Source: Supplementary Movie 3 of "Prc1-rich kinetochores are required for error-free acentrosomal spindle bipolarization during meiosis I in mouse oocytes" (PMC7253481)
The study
The authors remove the kinetochore protein Ndc80 from mouse oocytes (Ndc80 f/f Zp3-Cre), film meiotic maturation in culture, and ask what kinetochores do in building a spindle without centrosomes. Ndc80 normally anchors spindle microtubules to kinetochores.

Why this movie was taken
It belongs to the live imaging comparing control and Ndc80-deleted oocytes, and the methods cite it for how anaphase I onset was defined. The file gives no genotype; it is most likely an Ndc80-deleted oocyte, but this is inferred. Green is EGFP-Map4 (microtubules), magenta is H2B-mCherry (chromosomes); the grey background is probably transmitted light. Single panel. The methods describe z-projections of 11 confocal sections 4 µm apart, every 5 or 6 min; the clock (h:min:s) runs from -05:41:45 to 04:21:19 over 121 frames, about 5 min each. The event at time zero is not stated. No scale bar is visible in the frames seen.

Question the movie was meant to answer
How do the shape of the microtubule mass and the arrangement of the chromosomes change over time in this oocyte?

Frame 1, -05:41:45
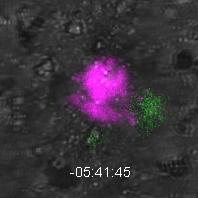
A mouse oocyte is starting meiosis I, when it must pull homologous chromosomes apart on a spindle built without centrosomes. In normal oocytes, acentriolar microtubule-organising centres (MTOCs) and chromatin-driven nucleation, through Ran-GTP, produce a ball of microtubules around the chromosomes. Motors and crosslinkers such as kinesin-5 and PRC1 then sort it into two poles, while the MTOCs fragment and move to the ends. Ndc80 at kinetochores grips microtubule plus ends, and it also brings PRC1 to kinetochores to help this sorting (PMC12214816). This oocyte lacks Ndc80: the same cell appears in the paper's Supplementary Movie 1, labelled Ndc80 f/f Zp3-Cre beside an Ndc80 f/f control.

At this point no spindle exists. EGFP-Map4 marks two separate microtubule clusters at the edge of the chromatin, a large one on one flank and a much smaller one nearby, most likely asters around MTOCs that have not yet merged or spread. H2B-mCherry shows the chromosomes as one lobed, crowded mass with a few protrusions, without a plate, and no clear microtubule array lies among them. That fits a stage close to nuclear envelope breakdown, but no nuclear boundary can be made out, so I cannot say whether it has already happened. The projection also overlaps chromosomes at different depths, so individual bivalents cannot be counted.

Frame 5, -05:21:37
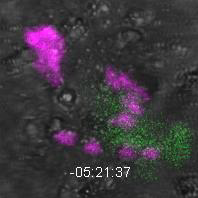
The oocyte is starting to build its spindle from inside the chromosome mass, and the chromosomes are dispersing as microtubules invade. Faint EGFP-Map4 appears among the loosening chromatin within about five minutes and fills a gap there by ten. Over the next ten minutes it spreads into a diffuse, irregular array continuous with the large flanking aster, with no poles. Microtubules now reach the chromosomes, so the nuclear envelope has very probably broken down, exposing chromatin to tubulin and Ran-GTP-driven assembly.

The chromatin splits just as the array expands: a large clump moves off to one side, while several compact bodies, probably single bivalents or small groups, lie around or over the microtubules. Normal oocytes also carry chromosomes to the surface of the early microtubule ball, but the control oocyte in Supplementary Movie 1 keeps its chromosomes in one compact group at this time, spread only about half as widely. Chromokinesins, lateral kinetochore contacts or pushing by growing microtubules could drive the scatter, unopposed by firm kinetochore capture. The distant clump has no microtubules above background beside it.

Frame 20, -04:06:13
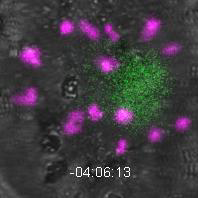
The oocyte has gathered its microtubules into one rounded, poleless ball, while its chromosomes have separated into individual bodies scattered around it. The large chromatin clump first opens into a ring-like mass, and from about -05:06 EGFP-Map4 appears inside it, so a second array grows among those chromosomes as they come apart, well away from the first. The two arrays draw together, touch by -04:46 as a two-lobed mass, and round up into one by about -04:31. Crosslinking and motors acting on overlapping microtubules would merge them in this way.

After that the change is slow: the ball enlarges a little but neither elongates nor forms poles. About 14 bodies are distinguishable, fewer than the 20 bivalents of a mouse oocyte, so some probably overlap or lie out of view. Several look more compact, which fits condensation.

Normal oocytes also pass through a ball stage, and the control in Supplementary Movie 1 is equally round at this elapsed time. Its chromosomes, however, all sit on the ball, whereas here many lie well beyond the detectable microtubules, spread nearly twice as widely. The early difference is therefore in holding the chromosomes rather than in shape, as weak kinetochore capture without Ndc80 would predict, although dim microtubules may still reach them.

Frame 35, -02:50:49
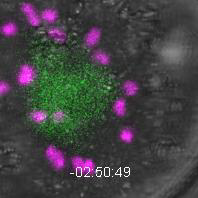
The oocyte is enlarging its microtubule ball without making it bipolar, while the chromosomes become distributed around it. At first most chromosomes lay to one side of the ball. By about -03:31 they surround it and the EGFP-Map4 signal has clearly risen. The mass then broadens, to at least a third larger than at -04:06, with no lasting elongation or focused poles. Continued nucleation around chromatin, together with MTOC activity, probably feeds this growth, while the sorting needed to make two poles has not yet visibly taken hold.

Individual chromosomes keep shifting, and neighbours overlap and part again. One small body overlies the ball from about -03:41 onward, but most stay at its rim or just outside. Pushing on chromosome arms by growing microtubules and chromokinesins could hold them there without firm end-on attachment. The ring could be a belt or the projected edge of a shell. The control oocyte in Supplementary Movie 1 is no more bipolar at this elapsed time, about 1.2 times as long as wide like this one, so the shape does not yet show a defect. Its chromosomes do lie on or against the ball, while here they spread about 1.7 times as widely, so the loose hold on chromosomes comes first.

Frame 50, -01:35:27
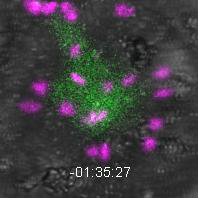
The oocyte is breaking the roundness of its microtubule ball, but on one side only, so it has an arm rather than two poles. By -02:40 EGFP-Map4 extends from the ball toward a group of outlying chromosomes. This lobe broadens by -02:25, weakens and shortens without disappearing around -01:55, then strengthens into a narrow arm ending beside that group at -01:35. No lasting extension forms opposite. Local nucleation near those chromosomes, a displaced MTOC, or kinesin-5 sliding a poorly balanced bundle could produce it; none is marked here.

More chromosomes now overlie the microtubules, about six or seven bodies compared with two, mostly gained by -02:10. They may have moved inward or across the ball's surface, which the projection cannot separate. Many others remain outside, and no plate forms. At this elapsed time the control oocyte in Supplementary Movie 1 has changed from a ball into a two-ended spindle about 1.6 times as long as wide, with its chromosomes gathering at the middle. The two oocytes therefore part ways in shape here, which fits the known need for Ndc80 in meiosis I bipolarisation (PMC12214816), although it is one oocyte against one control.

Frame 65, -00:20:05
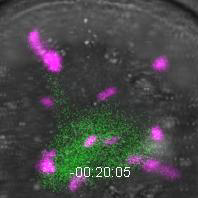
The oocyte is still reshaping its microtubule mass without settling on two poles, and the one-sided arm persists without becoming a spindle axis. The arm still reaches toward the outlying chromosomes at -01:15 and stays brighter than the opposite side until about -00:50. It is weakest from -00:45 to -00:35, then shows again as a thin strand from -00:30. Meanwhile the EGFP-Map4 body is roughly round at -01:00, then broadens, and by -00:20 it is skewed, densest toward one end, with no focused ends. Probably a weak bundle near those chromosomes keeps thinning and regrowing, while motor sorting fails to build a matching bundle opposite it.

The inward gain of chromosomes I noted earlier did not last: the number overlying microtubules falls, rises around -00:30, then falls again. Some now look rod-like, perhaps bivalents under tension or simply turning or overlapping. Without firm end-on attachment, chromosomes could drift like this. By now the control oocyte in Supplementary Movie 1 has held a bipolar spindle with a chromosome plate for an hour or more. The oocyte edge comes in and out of view as the field shifts, so spindle migration cannot be judged.

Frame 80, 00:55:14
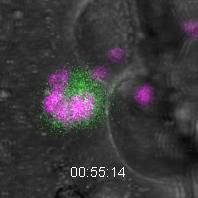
The oocyte has probably entered anaphase I and left M phase without first building a stable two-pole spindle. From -00:10 to time zero the broad EGFP-Map4 mass hollows out and shrinks toward one wall, while the chromosomes reach their widest spread near -00:05. By 00:25 the signal is down to about a third. Falling Cdk1 activity after APC/C activation would explain this loss, suggesting that time zero is anaphase onset. The control oocyte in Supplementary Movie 1 divides about two hours later, from a plate.

From 00:05 the chromosomes converge into an arc, fusing by 00:40 into a crowded clump while several stay far away. A thin microtubule strand runs from the clump toward these outliers from about 00:20 to 00:45. Most of it lies outside this field or is faint, but Supplementary Movie 1 shows it whole in the same oocyte. It is probably a midzone-like bundle stretched through a closing furrow. No two matched sets separate, so this looks like very unequal partitioning, although homologue separation cannot be resolved.

Curved boundaries resembling membrane appear near the clump from about 00:15, probably abnormal cytokinesis or blebbing; some outlying chromosomes overlie the compartments beyond. From 00:45 EGFP-Map4 brightens again, and by 00:55 it is compact around the clump, consistent with microtubule regrowth on chromatin, perhaps toward meiosis II.

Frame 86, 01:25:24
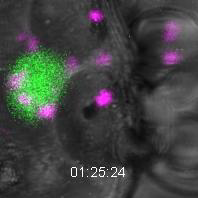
The oocyte is rebuilding a large microtubule ball, still without two poles, and the chromosomes that clustered at mitotic exit are separating again. EGFP-Map4 strengthens and spreads every few minutes from 00:55 to 01:10, first beside the clump and then around it, and by 01:25 it fills a dense, rounded body. The clump loosens from 01:00, and by 01:20 only a few bodies overlie the ball, with others at its rim. Part of this dispersal went unseen, because the ball lay mostly out of view at 01:15.

This supports the earlier suggestion of entry into meiosis II: Cdk1 activity is probably rising again, favouring nucleation around chromatin. The ball resembles the one in meiosis I, so the sorting problem appears to be recurring.

Several chromosome bodies lie over the membrane-bound compartments next to the ball, with no detectable EGFP-Map4 beside them. They may be cut off from the main cytoplasm in polar-body-like fragments, although the projection cannot prove enclosure.

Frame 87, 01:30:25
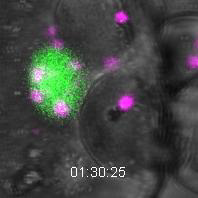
The oocyte keeps its microtubules in one rounded, poleless ball, and a few chromosomes shift around it. EGFP-Map4 covers about the same area as five minutes ago, with perhaps a slightly denser core, so the fast regrowth has probably levelled off.

Once the shift of the whole field is allowed for, one chromosome body that lay just outside the ball on the side facing the compartments now overlies its edge, and the next body out is closer too. Microtubules too sparse to see, or cytoplasmic flow, could have carried them in. On the opposite side the bodies also change places, with one now nearer the rim, so there is no general gathering and no plate. This looks like loose, lateral attachment rather than firm end-on capture, although a projection cannot show contacts.

The bright body in the rounded compartment beside the ball keeps its place next to a dark inclusion there, which modestly strengthens the idea that it is enclosed and out of the ball's reach.

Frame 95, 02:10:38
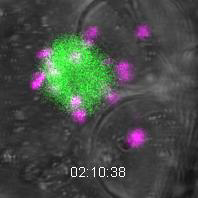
The oocyte has enlarged its microtubule ball, tried out a long axis and lost it again. EGFP-Map4 covers a larger area by about 01:45, so my suggestion that regrowth had levelled off was premature. The mass lengthens and tapers at one end by 01:55, but by 02:05 it is broad and rounded, with no focused poles. Motors may be sliding microtubules into an axis that nothing stabilises.

The chromosomes shift toward the periphery. Two that overlay the side away from the compartments now project beyond it, with paler material just inside. Another body lengthens across the rim from about 01:50 and appears as two, inner and outer, by 02:10. Arms pushed outward while another part stays held, separating chromatids, or two overlapping chromosomes parting could explain this; the projection cannot decide. There is no plate.

The body in the rounded compartment stays beside its inclusion, still consistent with enclosure. The ball, however, now overlies the edge of the neighbouring compartment, so separation there is less certain.

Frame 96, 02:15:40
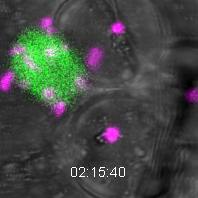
The oocyte still has no two-pole spindle, though its microtubule ball becomes slightly oval. EGFP-Map4 narrows across one axis without focusing at either end. With only one interval, I read this as a weak axis like those that failed before, or the ball turning.

Chromosomes keep moving independently around it. Relative to the bodies in the compartments, one at the rim moves inward to overlie the ball's edge, another slides along the rim away from the compartments, and the rod-like one on the opposite side moves farther out. Movement in such different directions argues against whole-ball drift alone and fits local pushing, or loose lateral contacts, without stable end-on attachment. There is still no plate.

The body in the rounded compartment stays beside its inclusion. Another chromatin body lies far beyond the compartments, but the field shift brought it into view, so it is not evidence of new separation.

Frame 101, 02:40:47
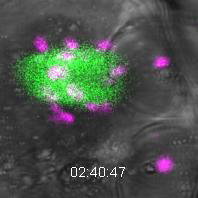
The oocyte has stretched its microtubule ball into a clear oval and held it for about 20 minutes. It is about 1.7 times as long as wide, more than the 1.5 or so of the axis that failed around 01:50, so calling it just another weak one undersold it. The axis swings toward the compartments by 02:20, then the EGFP-Map4 mass lengthens, mainly at the end away from them, while narrowing. Outward sliding of antiparallel microtubules, probably by kinesin-5, would do this without Ndc80. Both ends stay blunt, so pole focusing still lags.

Chromosomes mostly line the two long flanks or overlie the body, leaving the far end nearly bare. They spread along its length without a plate, as expected if they are pushed aside or held laterally rather than balanced by end-on pulling.

The elongated body over the nearer compartment resolves into two by 02:20; one then overlies the spindle's near end, and the other shifts to its flank. That chromatin was therefore probably not sealed off, whereas the bodies beside inclusions stay put.

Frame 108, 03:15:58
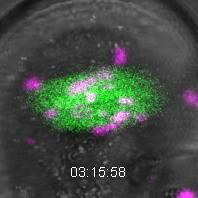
The oocyte is now converting its oval into a spindle-shaped array, with an axis that has lasted nearly an hour. The EGFP-Map4 mass lengthens progressively by about a fifth while its width barely changes, and by 03:15 both ends taper, so the blunt-ended description no longer holds, although neither end is sharply focused. Kinesin-5 sliding, continued nucleation and some dynein/NuMA or kinesin-14 crosslinking at the ends could produce this without Ndc80.

The chromosomes do not follow with a plate. Several overlie the body along its length, some drawn out or lined up along its axis, perhaps bound laterally to bundles. Others are poorly held: one on the flank away from the inclusion-bearing chromatin moves outward from 02:50, then lies close to the rim again by 03:15. The body that overlay the end facing the compartments moves outward in steps over about 20 minutes: it is at the tip by 02:55, outside at 03:00 and still farther out by 03:10, as if pushed out along microtubules. Bipolar shape is therefore emerging without chromosome alignment.

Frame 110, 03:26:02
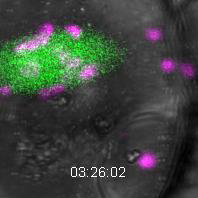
The oocyte is holding its spindle-shaped array rather than changing it, which suggests that sliding and end-bundling forces now balance without sharply focusing the poles. EGFP-Map4 stays about as bright and as wide, and the end facing the compartments remains tapered while swinging away from the inclusion-bearing chromatin. The opposite end is out of view at 03:26, but the wider view of this oocyte in Supplementary Movie 1 shows it, and the spindle has lengthened by only about 4%.

The chromosomes keep rearranging at the edges. The body that lay off the flank away from the inclusion-bearing chromatin comes in by 03:21 and overlies the rim by 03:26. Others near that flank shift outward into a chain along it, while the row on the opposite flank breaks apart. Moves both toward and away from the array fit lateral sliding and arm pushing, without stable end-on capture.

Three bodies now lie between the spindle and the oocyte edge. Two were already there. One of these, free in the cytoplasm, slides past the spindle's end toward the far flank, while the other keeps its place relative to the inclusion-bearing chromatin. There is neither a plate nor two separating sets.

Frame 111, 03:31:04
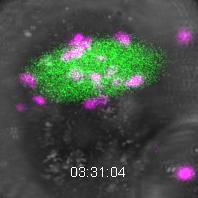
The oocyte keeps its long, roughly oval spindle, while chromosomes redistribute along it without reaching a midzone. Both ends of the EGFP-Map4 mass are in view again: it is about twice as long as wide, and the end facing the compartments looks blunter than five minutes ago. The overall axis persists, but pole focusing remains weak.

Relative to the inclusion-bearing chromatin, two bodies near opposite flanks shift toward that blunter end, while the elongated cluster on one flank moves slightly the other way. Outward-directed motors or pushing on arms, with loose lateral contacts, could spread them like this. The cluster now resolves into a rod and at least one more body, and additional bodies become distinct over the spindle; turning or overlap in the projection could explain both.

Three bodies lie at or beyond the opposite end, as they have since about 03:15, so that end is no longer nearly bare as at 02:40. They stay there rather than being drawn back, which fits weak capture. There is still no plate.

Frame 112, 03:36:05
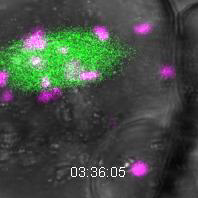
The oocyte keeps its spindle-shaped array and draws the end facing the compartments back into a taper, so the blunt end I noted five minutes ago was not lasting. Measured from the inclusion-bearing chromatin, this EGFP-Map4 tip reaches slightly farther out. The opposite end is out of view here, but the wider view of this oocyte in Supplementary Movie 1 shows total length unchanged, so the array is shifting or tilting slightly rather than elongating. Re-tapering at constant length suggests that crosslinkers gather the microtubule ends only weakly and reversibly.

One chromosome on the flank makes a clear move toward the tapering end, while the rod on the other flank and the pair just outside it hardly move. Such an isolated run is probably lateral transport along local bundles, or pushing on its arms. The elongated cluster becomes more compact, perhaps by turning or overlapping. Some bodies over the spindle also shift, in different directions, and still no plate forms.

The body near the oocyte edge was previously outside the field, so it is not evidence of a new loss.

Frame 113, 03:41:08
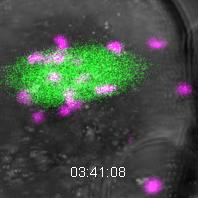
The oocyte holds its bipolar-shaped spindle, while its chromosomes keep moving along the flanks instead of gathering at a midzone. Both ends of the EGFP-Map4 mass are in view and tapered, and it is slightly more than twice as long as wide, so the axis is stable even though neither pole is sharply focused.

The cluster on the flank away from the inclusion-bearing chromatin opens into at least three bodies. One projects beyond the microtubules, while another lies closer to the end away from the compartments, so last frame's compactness was probably overlap. On the other flank, the outside pair and the body overlying the rim shift the opposite way, toward the compartments, and now appear joined. A slight turn of the spindle could account for part of these opposite shifts, but not for the cluster spreading apart. Lateral sliding and pushing on arms, without end-on anchoring, remain the likely explanation.

The rod and the chromosome near the compartment-facing end mostly travel with the spindle, suggesting some are held laterally. There is still no plate.

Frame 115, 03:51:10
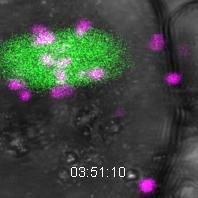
The oocyte keeps its spindle at constant length, lets one end go slightly blunt, and regroups some chromosomes near the middle without making a true plate. By 03:51 the EGFP-Map4 end facing the compartments is blunter and lies closer to the rod beside it, so bundling there remains reversible. The far end leaves this field, but the wider view of the same oocyte in Supplementary Movie 1 shows no measurable shortening, so the axis as a whole is not loosening.

The chromosome near that tip slides back along the flank toward the middle, reversing its earlier run and weakening my idea that it was held laterally in place. Two interior bodies also draw together, forming an irregular band with others across the spindle. Lateral sliding or antagonistic motors could gather them, though overlap in depth exaggerates alignment. Meanwhile one member of the opposite cluster moves toward the far end by 03:46, and by 03:51 it lies just off that end, so chromosomes move inward and outward at the same time.

Beyond the blunted tip, the gap to the nearest outlying body widens. The curved compartment boundary is no longer visible, probably from a focus or field shift, so enclosure cannot be reassessed.

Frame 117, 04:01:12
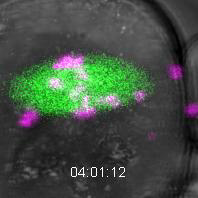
The oocyte is re-tapering its spindle and gathering several chromosomes into a loose band across the middle, but others still escape toward the ends. At 04:01 both ends of the EGFP-Map4 mass are in view. It is about 2.2 times as long as wide, so the blunting at 03:51 was temporary and the axis has not collapsed.

On the flank away from the inclusion-bearing chromatin, one body slides back to the middle by 03:56, while the neighbouring cluster shifts slightly toward it; by 04:01 they overlap or touch. The interior band changes shape but holds: it is narrowest along the spindle axis at 03:56 and slightly looser at 04:01, reaching nearly flank to flank. Chromokinesins or CENP-E could move chromosomes inward along bundles without Ndc80, while the shifting of individual bodies within the band suggests that nothing fixes them there.

Near the compartment-facing end, an elongated body resolves into two. One then moves outward to the tip, while the pair off the far end stays outside. Alignment is therefore partial, without a stable plate or two separating sets.

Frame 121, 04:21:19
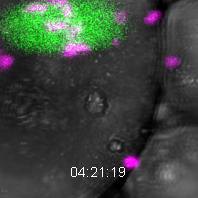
The oocyte ends the recording with a bipolar-shaped spindle and a plate-like chromosome band, though still incomplete. The band loosens a little at 04:06 to 04:11. By 04:16 several chromosomes form an irregular band nearly flank to flank, helped by one flank group that draws in toward the middle, and by 04:21 an interior body beside it lengthens and closes on it. Inward transport along bundles, perhaps by chromokinesins or CENP-E, is probably gaining ground. The band is still looser than the control's meiosis I plate in Supplementary Movie 1, and about a third of the visible chromatin lies off the spindle. The spindle also shortens by roughly a tenth after 04:01, unless it has tilted.

Holding remains weak. The opposite flank's cluster splits, leaving a rod toward the far end. The chromosome at the compartment-facing tip moves slightly inward, then outward again by 04:21. A small, dim body outside that end approaches the spindle and probably reaches its edge, perhaps drawn by sparse microtubules.

At 04:21 the oocyte's dark edge is clear: one body lies beyond it and the inclusion-bearing chromatin sits at it, which strengthens the idea that some chromatin was cut off. No two sets separate and EGFP-Map4 stays bright, as expected of an egg held in meiosis II, which normally waits there for fertilisation.

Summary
A mouse oocyte nucleates microtubules from MTOCs and chromatin, then normally sorts them into two poles while Ndc80 anchors chromosomes end-on. This oocyte lacks Ndc80: it is the cell labelled Ndc80 f/f Zp3-Cre in Supplementary Movie 1. EGFP-Map4 first marks asters beside crowded chromatin (-05:41). Microtubules invade as chromosomes disperse (by -05:21), and two arrays fuse into one rounded mass between -04:46 and -04:31. It enlarges and keeps a one-sided arm, but forms no lasting axis or plate through -00:10. Microtubule signal then falls to about a third by 00:25 and chromosomes clump by 00:40, with a thin microtubule strand leading to a few outliers, so the oocyte probably exits meiosis I with very unequal partitioning. Regrowth from 00:45 builds a second ball, in what is very probably meiosis II. This becomes a lasting oval by 02:40 and a tapered, spindle-shaped array by 03:15, probably through kinesin-5 sliding and crosslinking at the ends. Chromosomes keep moving along its flanks, and a partial band forms from about 03:51 to 04:21. Some never join it, consistent with transport along microtubules without firm anchoring.

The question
The movie answers the descriptive question clearly in outline. Before time zero, the microtubule mass stays ball-like or lopsided with chromosomes scattered around it (-04:06 to -00:20). It then shrinks while chromosomes cluster (00:00 to 00:40), regrows as a ball (01:25), and elongates (02:40 to 03:31). Chromosomes form only an irregular band, best seen at 04:16 to 04:21, with others off the ends.

The control in Supplementary Movie 1 helps with the causal question. Both oocytes have a round ball for nearly four hours. The control keeps its chromosomes on the ball, about half as widely spread, becomes bipolar at about the fourth hour and divides from a plate near 7 h 45 min. Loss of hold on chromosomes therefore precedes the failure to become bipolar. This is one oocyte against one control, and time zero is inferred. Projection and overlap hide contacts, chromosome number and homologue separation.

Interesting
1. The oocyte gains a lasting axis only in the second, probably meiosis II, phase. Ndc80 brings PRC1 to kinetochores and this supports bipolarity in meiosis I (PMC12214816). Kinetochores may matter less later, or microtubules or antiparallel crosslinkers may be more abundant; EGFP-Map4 is brighter in the second array than in the first, though the marker itself may have accumulated. The shape difference is clear, its cause uncertain. Imaging PRC1, kinesin-5 and MTOCs in both divisions, with PRC1 tethered to microtubules in meiosis I, would test this.

2. The oocyte leaves meiosis I with unaligned chromosomes, and about two hours earlier than the control (5 h 42 min against about 7 h 45 min). Depleting Spc24, a partner of Ndc80, removes Mad2 from mouse oocyte kinetochores and speeds meiosis I (PMC5342138), so a weakened checkpoint is plausible; I am fairly confident of exit but not of its mechanism. Imaging cyclin B1 or securin with Mad2, plus Mps1 inhibition and rescue with Ndc80 mutants, would help.

3. Chromatin lies over membrane-bound compartments after about 00:15 (for example 02:15), and at 04:21 one body lies beyond the oocyte's edge. In activated mouse eggs, scattered chromosomes each raise their own cortical cone (PMC2746308), so dispersed chromosomes here may cause several protrusions in place of one polar body. My confidence in enclosure is moderate. Membrane and actin labels with full z-stacks, plus Ran inhibition, could test it.

